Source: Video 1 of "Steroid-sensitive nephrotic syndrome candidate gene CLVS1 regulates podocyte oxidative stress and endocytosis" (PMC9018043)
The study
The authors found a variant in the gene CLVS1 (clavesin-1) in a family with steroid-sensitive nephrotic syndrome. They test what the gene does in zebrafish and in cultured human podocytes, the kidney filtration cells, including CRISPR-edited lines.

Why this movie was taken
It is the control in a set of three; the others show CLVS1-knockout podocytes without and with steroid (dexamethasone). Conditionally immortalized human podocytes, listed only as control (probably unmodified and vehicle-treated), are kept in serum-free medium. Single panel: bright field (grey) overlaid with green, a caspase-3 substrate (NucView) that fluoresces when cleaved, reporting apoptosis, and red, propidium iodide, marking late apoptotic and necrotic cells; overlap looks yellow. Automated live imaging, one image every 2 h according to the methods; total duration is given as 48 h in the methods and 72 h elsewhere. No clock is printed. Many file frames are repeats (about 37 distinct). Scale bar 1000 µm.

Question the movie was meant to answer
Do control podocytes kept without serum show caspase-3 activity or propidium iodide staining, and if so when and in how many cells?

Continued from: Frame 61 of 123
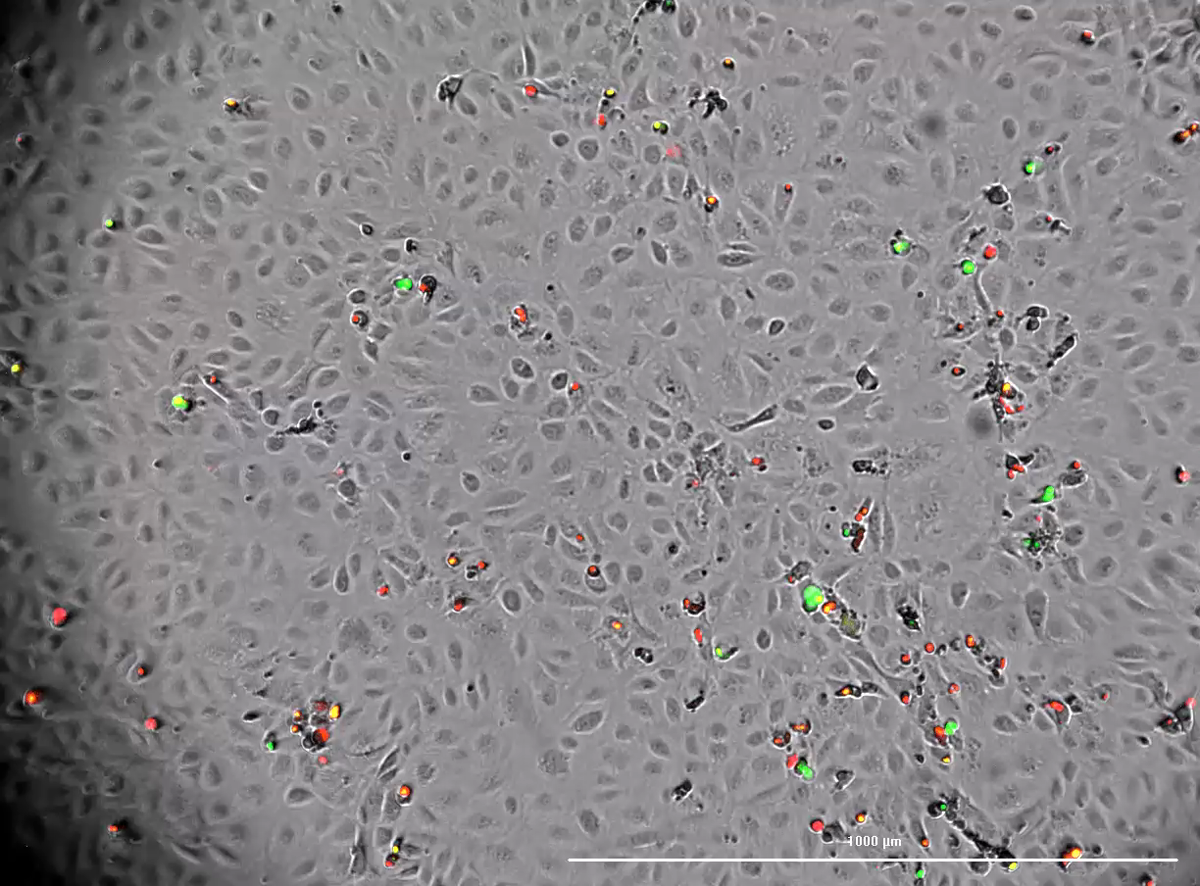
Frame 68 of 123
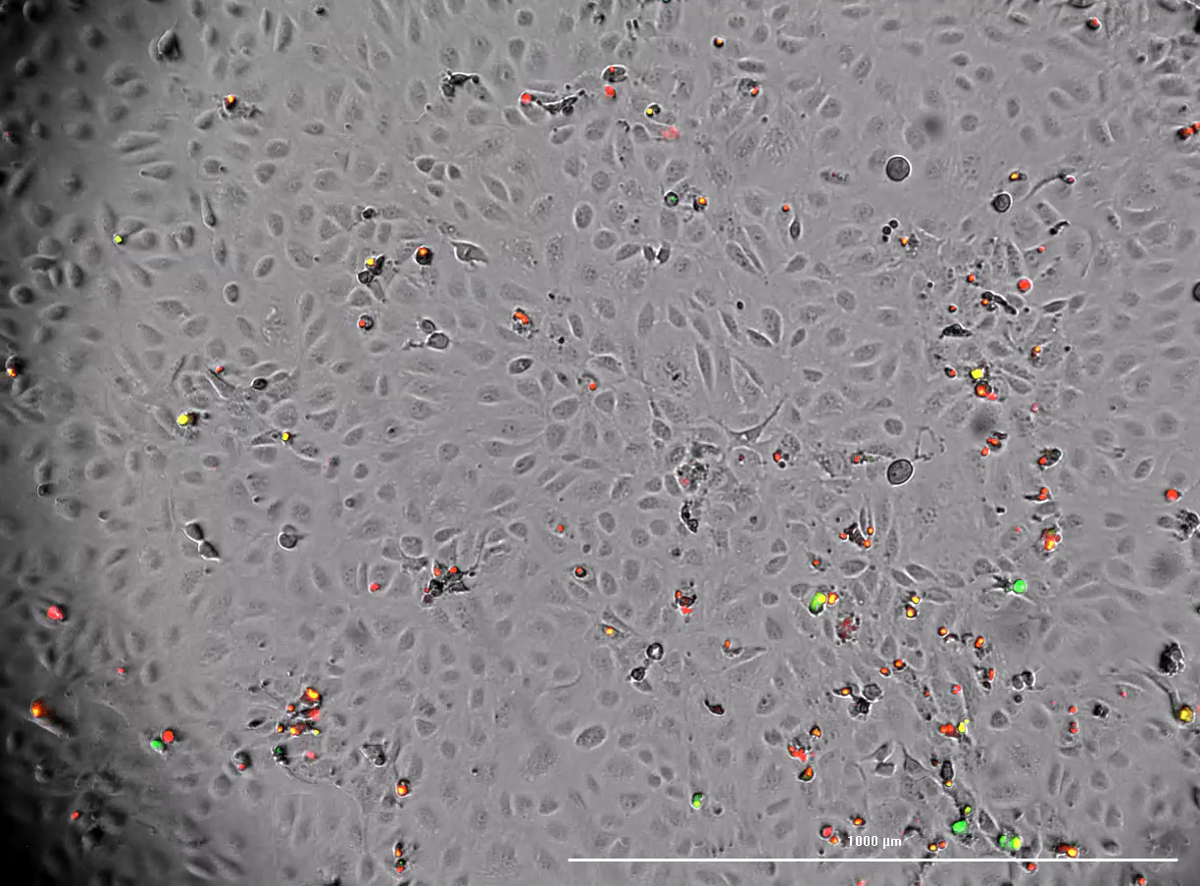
Membrane failure now outpaces caspase-3 activation, so last interval's wave is passing into late apoptosis: over two image steps (about 4 h) clear, mainly NucView-positive bodies fell from about fifteen to about six, while propidium iodide-positive ones multiplied. The fall need not mean less death.

The right-hand cell seen rounding and blebbing completed the sequence, its faint NucView fragments becoming bright and double-positive, then mostly propidium iodide-positive. The large lower-right cell is still only partly converted after both steps. Its dimmed neighbour has lost NucView completely and gained more diffuse propidium iodide, which fits a leaking membrane and dispersing contents.

The shrivelled cluster right of centre, unlabelled for three images, has now acquired propidium iodide together with faint NucView specks within one step, so caspase activity probably became detectable only as the membrane failed. New activations include parts of the collapsed strand at the lower right. Two large, rounded, unlabelled cells have appeared, either dividing or detaching. Most podocytes remain spread and unlabelled.

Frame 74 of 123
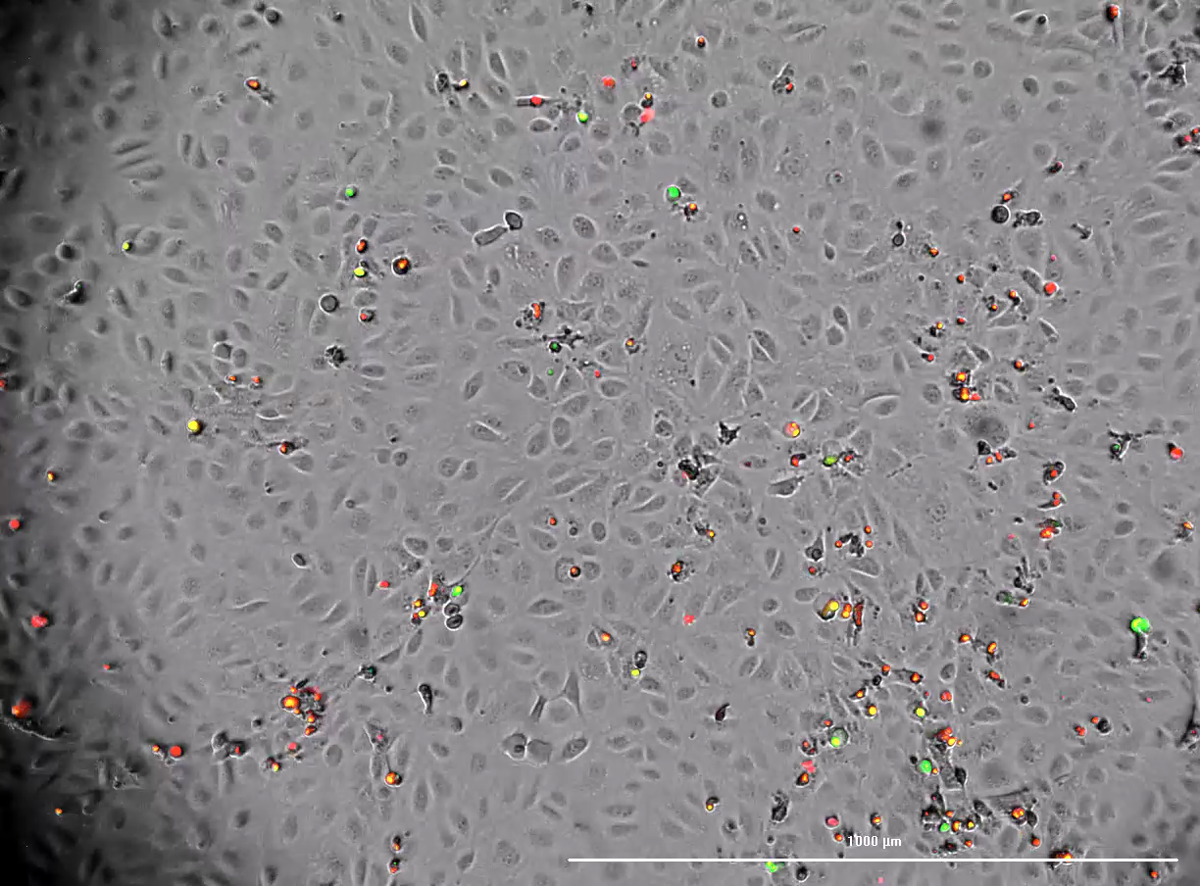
Caspase-3 activation has risen again and is already passing into membrane failure: mainly NucView-positive bodies more than doubled, from about five to about thirteen, in the first image step, then fell back to about nine in the second (together about 4 h) as others became double-positive. Deaths are now concentrated in the lower right, which holds nearly three times as many labelled bodies as its area predicts. There, several cells contracted into dark, blebbed, largely unlabelled clumps in the first step, and NucView bodies appeared among them in the second. This again places collapse before detectable reporter, and the clustering fits local crowding or signals from dying neighbours, though neither is shown.

Membrane failure still varies. The NucView-positive cell on a thin stalk held its signal for one more image, then broke into dim, partly propidium iodide-positive fragments. A round cell right of centre appeared brightly NucView-positive in the first step, and a probably identical one nearby is mainly propidium iodide-positive in the second. An upper-centre cell kept NucView over both steps, while the large lower-right cell remains only partly converted.

The two large, rounded, unlabelled cells first shrank and are now no longer identifiable, so re-spreading after division or detachment both remain possible. Hundreds of podocytes stay spread and unlabelled.

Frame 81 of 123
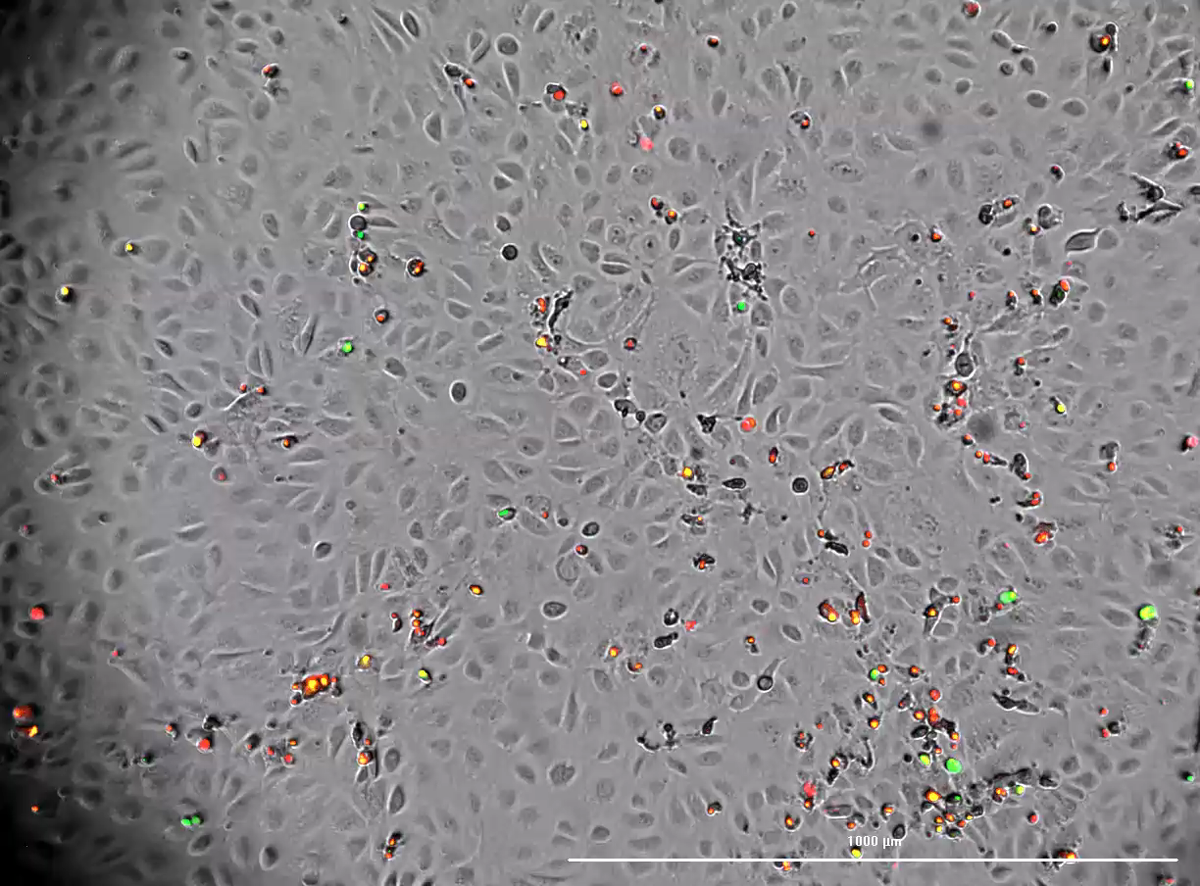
Caspase-3 activation and membrane failure are roughly balanced: about fifteen podocytes or fragment clusters still carry clear or partial NucView, while different cells supply the signal. New deaths extend well beyond the lower right, which argues for population-wide stress with some local clustering.

At the left edge, a dark, unlabelled clump became brightly NucView-positive and then double-positive over two image steps (about 4 h). A collapsed cluster just below centre followed the same course. In the lower right, a dark, rounded body beside a NucView-positive one lit up at the next image as its neighbour shifted toward double-positive. In the upper centre, spread cells gave way to a large blebbed cluster, mostly still unlabelled an image later, with one NucView body beside it.

The large lower-right cell is finally mostly propidium iodide-positive, and the upper-centre cell converted after holding NucView for another image. The bright right-edge cell still retains NucView, so membrane survival varies widely. Hundreds of spread, unlabelled podocytes remain.

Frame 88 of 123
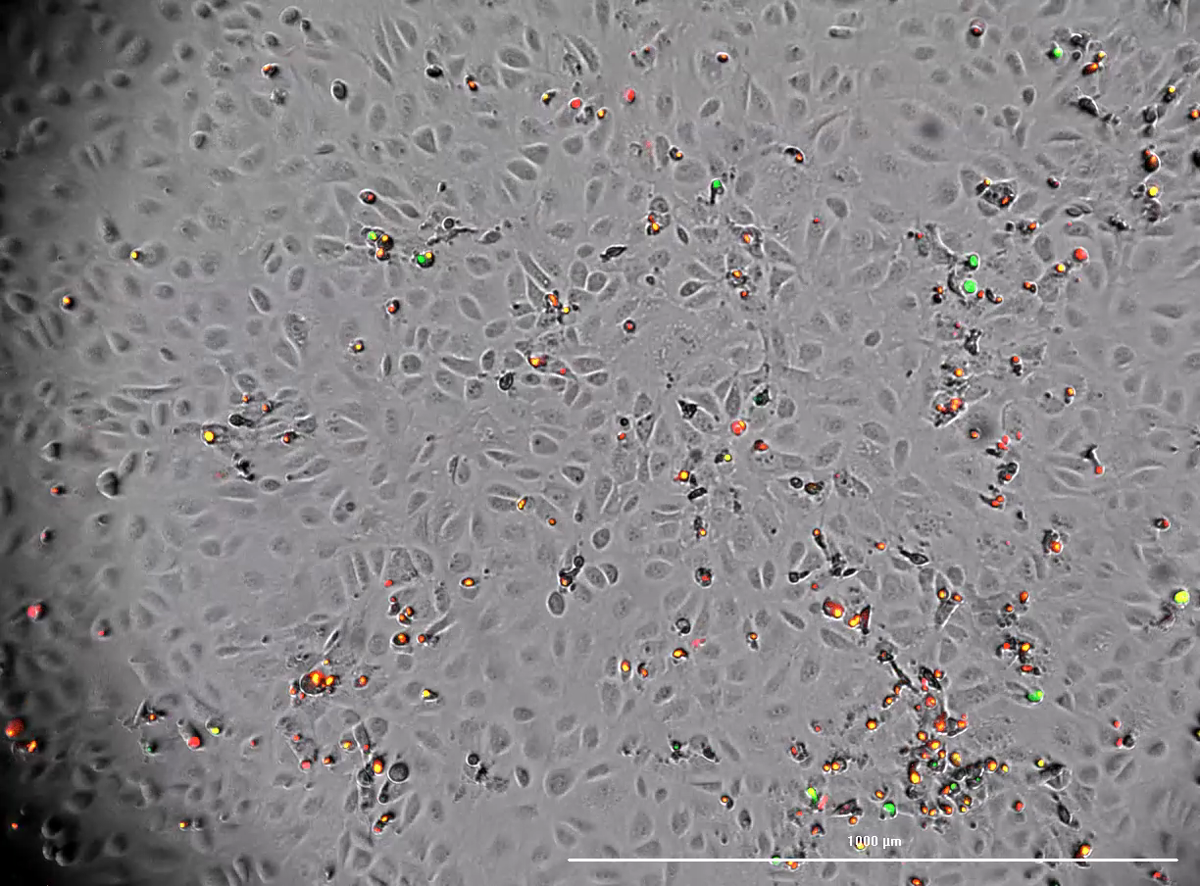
Caspase-3 activation continues across the population, but membrane failure runs slightly ahead. About ten podocytes or fragments now carry clear NucView, with several faint or partial ones, while double-positive and propidium iodide-positive corpses accumulate, especially in the lower right.

A contracted, unlabelled cell there became faintly, then brightly NucView-positive over two image steps (about 4 h), again placing collapse before detectable reporter. In the right half, cells contracted into dark clumps in the first step and two bright NucView bodies appeared beside them in the second. The large blebbed upper-centre cluster now contains propidium iodide-positive fragments, so it was dying.

Membrane failure remains uneven. A bright lower-right cell lost its NucView-dominant signal by the next image, whereas the right-edge cell is only now becoming double-positive. Such variation could reflect differences in energy reserves or in how each cell fragments.

Fresh activations at the upper right and upper left confirm that death is not confined to the corpse-rich area. Hundreds of podocytes remain spread and unlabelled.

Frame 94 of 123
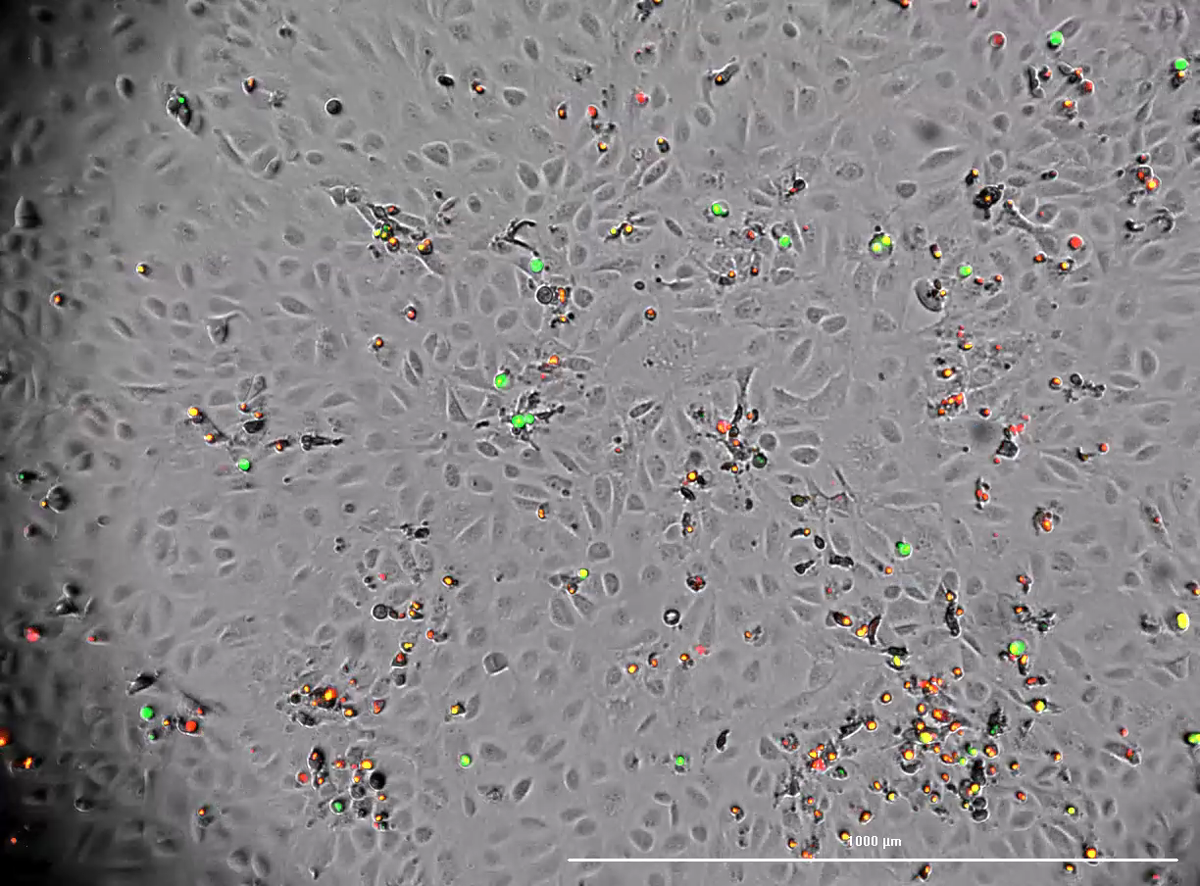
Caspase-3 activation has surged again across the population: about eighteen podocytes or fragment clusters now carry clear or partial NucView, up from about ten, over two image steps (about 4 h). Activation outran membrane failure, since many of the new bodies show little or no propidium iodide.

Collapse still leads the reporter. Left of the upper centre, cells contracted into a dark strand in the first step, and a bright NucView body appeared beside it in the second. Further down, a dark rounded cell lit up, then a shrivelled group just below it did so an image later, which fits local influence or chance. At the upper left, a dark clump gained faint NucView.

Membrane failure again varies. In the lower right, one new NucView body became double-positive by the next image, while a spindle-shaped cell that had shrivelled held NucView alone in both. The right-edge cell remains double-positive rather than fully converted. Activations now span nearly all regions, consistent with population-wide survival-factor loss, yet hundreds of podocytes stay spread and unlabelled.

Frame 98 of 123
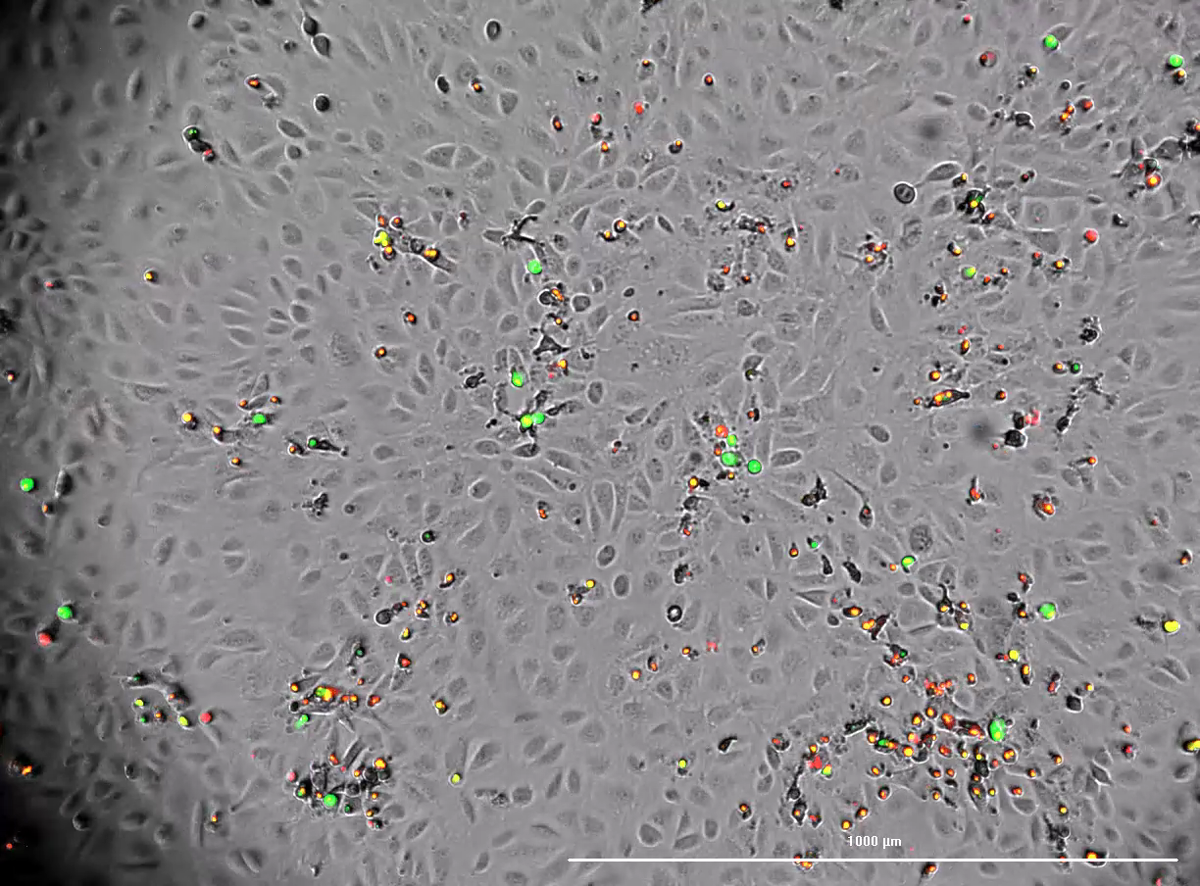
Caspase-3 activation and membrane failure are nearly balanced over this single image step (about 2 h): some seventeen podocytes or fragment clusters still carry clear or partial NucView, but many are different cells. In the centre, a dark body with faint NucView became bright beside another newly bright one. Dark, faintly positive clumps in the lower right and lower left now also contain bright bodies, and a blebbed cluster farther right did the same. The faint-to-bright rise suggests that cleaved dye keeps accumulating on DNA after collapse, though chromatin condensation could add to it.

Several of the last surge's cells are losing membrane integrity. Two upper-centre bodies went from NucView alone to double-positive within the step, while their brighter neighbour broke into mostly propidium iodide-positive fragments. Others, including the two at the upper right, still retain NucView.

New activations at the left edge keep death population-wide, yet hundreds of podocytes remain spread and unlabelled.

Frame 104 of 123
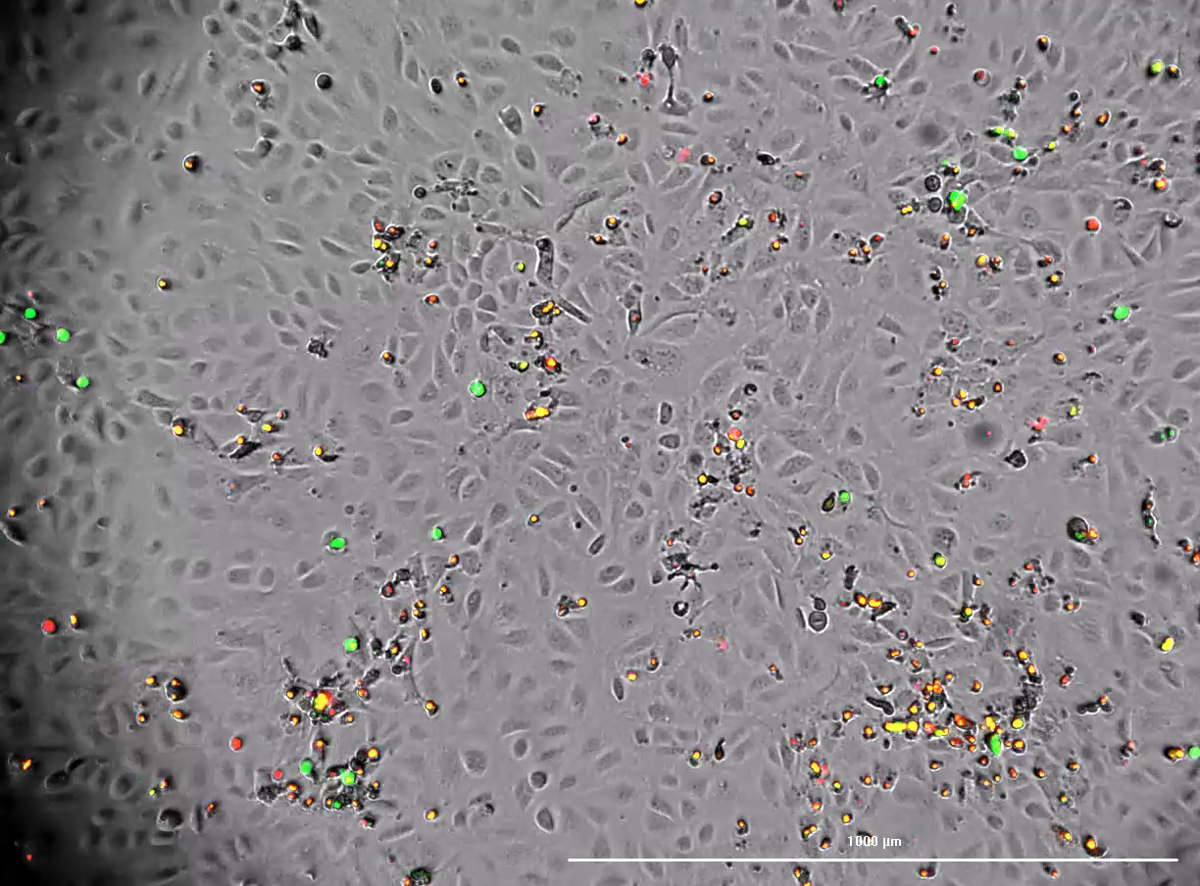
Caspase-3 activation and membrane failure stay roughly balanced over two image steps (about 4 h): clear NucView dipped as last interval's cells became permeable, then returned to about nineteen cells or fragment clusters.

Most of the rise came in the second step, where podocytes had already contracted. At the left edge, dark clumps gave way to four bright bodies with no visible propidium iodide. In the lower left, at least two faint bodies became bright. A blebbed, unlabelled cluster in the right half showed only a faint NucView speck after the first step, before a large bright body appeared at its site. This fits caspase substrate cleavage becoming detectable hours after collapse in some cells.

The bright central group lost membrane integrity within one step, whereas the body above and left of it dimmed, then became double-positive by the second. A touching pair of rounded, unlabelled cells at the upper right appeared and then was gone, compatible with division and re-spreading or with detachment. Hundreds of podocytes remain spread and unlabelled.

